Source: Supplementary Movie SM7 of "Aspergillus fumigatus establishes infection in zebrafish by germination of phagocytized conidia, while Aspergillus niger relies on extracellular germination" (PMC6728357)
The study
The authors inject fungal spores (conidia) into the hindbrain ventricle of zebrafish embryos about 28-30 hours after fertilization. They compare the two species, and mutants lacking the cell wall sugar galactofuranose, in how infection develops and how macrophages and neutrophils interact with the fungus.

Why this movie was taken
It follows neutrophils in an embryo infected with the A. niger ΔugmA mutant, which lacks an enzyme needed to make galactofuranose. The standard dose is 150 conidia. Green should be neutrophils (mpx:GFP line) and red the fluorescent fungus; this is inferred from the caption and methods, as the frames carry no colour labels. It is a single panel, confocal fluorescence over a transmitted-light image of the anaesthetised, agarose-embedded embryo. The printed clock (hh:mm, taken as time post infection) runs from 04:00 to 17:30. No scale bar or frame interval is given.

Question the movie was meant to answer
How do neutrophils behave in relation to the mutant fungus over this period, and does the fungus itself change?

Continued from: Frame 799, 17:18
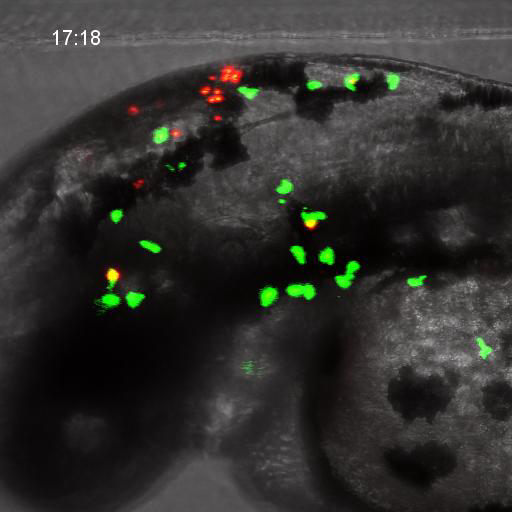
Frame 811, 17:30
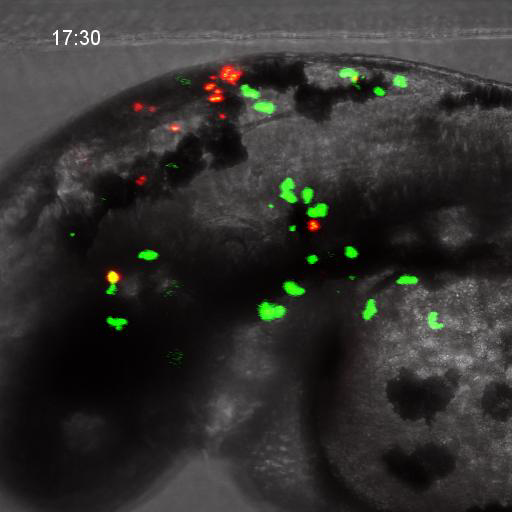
The neutrophils sample even the escaped conidia briefly, so last note's possible handover at the ventral clump now looks like transient contact. The capping neutrophil slides off forward and dorsally, leaving the clump bare by 17:24. A second neutrophil, apparently from the chain below, climbs past its trunkward side, presses against it at 17:28 and sits just dorsal by 17:30. The clump hardly moves, so its carrier, probably a macrophage, has kept its cargo.

At the core, one neutrophil crawls up from the front and overlaps its forward side around 17:24 to 17:28, while another touches its trunkward side; by 17:30 the core is bare and bright again. The carrier near the eye keeps its conidia while its neighbours scatter, and the dorsal-trunk carrier still overlaps a small spot.

After 13.5 h, neutrophils remain numerous and mobile. They and probably macrophages have dispersed the mutant conidia, but no hyphae have appeared and clearance is not demonstrated. Persistent fluorescence cannot tell whether these conidia are alive, so dormancy, suppression or killing remain possible.

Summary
An embryo relying on innate immunity recruits neutrophils to ΔugmA conidia, which persist as its phagocytes relocate them. At 04:00 about a dozen mpx:GFP neutrophils already lie around two main conidial clusters in the dorsal hindbrain. By 05:06 they form a small swarm on the trunkward cluster, probably sustained by attractants from phagocytes and fungus. Supply from behind the ear, and perhaps from blood, raises their numbers by 06:20. From about 08:30 the swarm loosens and refills in waves; overlap of its fungal core drops from nearly nine tenths at 08:20 to under half by 08:46. By about 10:50 packing has given way to sampling, with neutrophils touching conidia for minutes and leaving.

Meanwhile the fungus spreads out. Some neutrophils carry fungal signal across the hindbrain, forward from the core (08:54 to 09:04) and trunkward past it (10:04 to 10:50). One clump leaves the core between 14:08 and 14:26 in contact with neutrophils, then travels on without mpx:GFP signal, probably inside an unlabelled macrophage. At 17:30 neutrophils are still numerous and mobile but mostly away from the bright, bare core; other conidia lie near the eye, behind the ear and on the dorsal trunk.

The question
The movie answers this partly. Neutrophil behaviour is clear: early swarming (05:06 to 08:28), then waves, then brief contacts that leave conidia bright (08:14, 13:46, 17:30). A minority appear to carry fungus for longer, such as the front holder (07:28 to about 11:28) and the carrier near the eye (15:52 to 17:30), though overlap in depth cannot be excluded.

The fungus changes in distribution, with no hyphae visible and no overall loss of fungal signal. A spot ahead of the core sits still from 11:44, and another beneath a melanophore barely moves from about 06:00, neither visibly growing. Swelling or very short germ tubes could be missed, and fluorescence does not report viability. In the study's companion movie of the same mutant in a Pu.1 morphant, in which phagocyte development is blocked, fungal spots stay put and send out filaments, visible from about 11:30 and obvious by 14:40. The mutant can therefore germinate in this period, and phagocytes probably both suppress it and move it here. In the companion wild-type A. niger movie, a short filament is visible beside a neutrophil by 18:48, but fungal load and timing differ, so single embryos cannot show what losing galactofuranose changes.

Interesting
First, neutrophils gather near the travelling clump by 16:50; one parks beside it from about 15:58. A macrophage may export conidia and attract neutrophils, perhaps after a handover like those seen with other conidia [PMC6746390]. I am moderately sure of the carrier, less of attraction or handover. A combined mpeg1 and mpx reporter and macrophage depletion would test this.

Second, neutrophils lose the swarm while its target persists (08:44 versus 15:10). Desensitisation, macrophage screening or conidial death could explain it. The loosening is well supported, its cause unknown. Leukotriene B4 receptor mutants, a viability reporter in the conidia and matched wild-type infections would separate these explanations.

Third, melanophores change from slender, branched cells at 04:00 to broad patches at 08:44, and those over the yolk are compact blocks by 15:10. This probably reflects normal maturation and pigment redistribution; a link to infection is speculative. Pigment does distort the reading: the spot beneath a melanophore dims from about 08:00 to 13:15 as the tissue over it darkens, then recovers, which could be mistaken for killing and regrowth. Pigment-free and mock-injected embryos would settle both points.

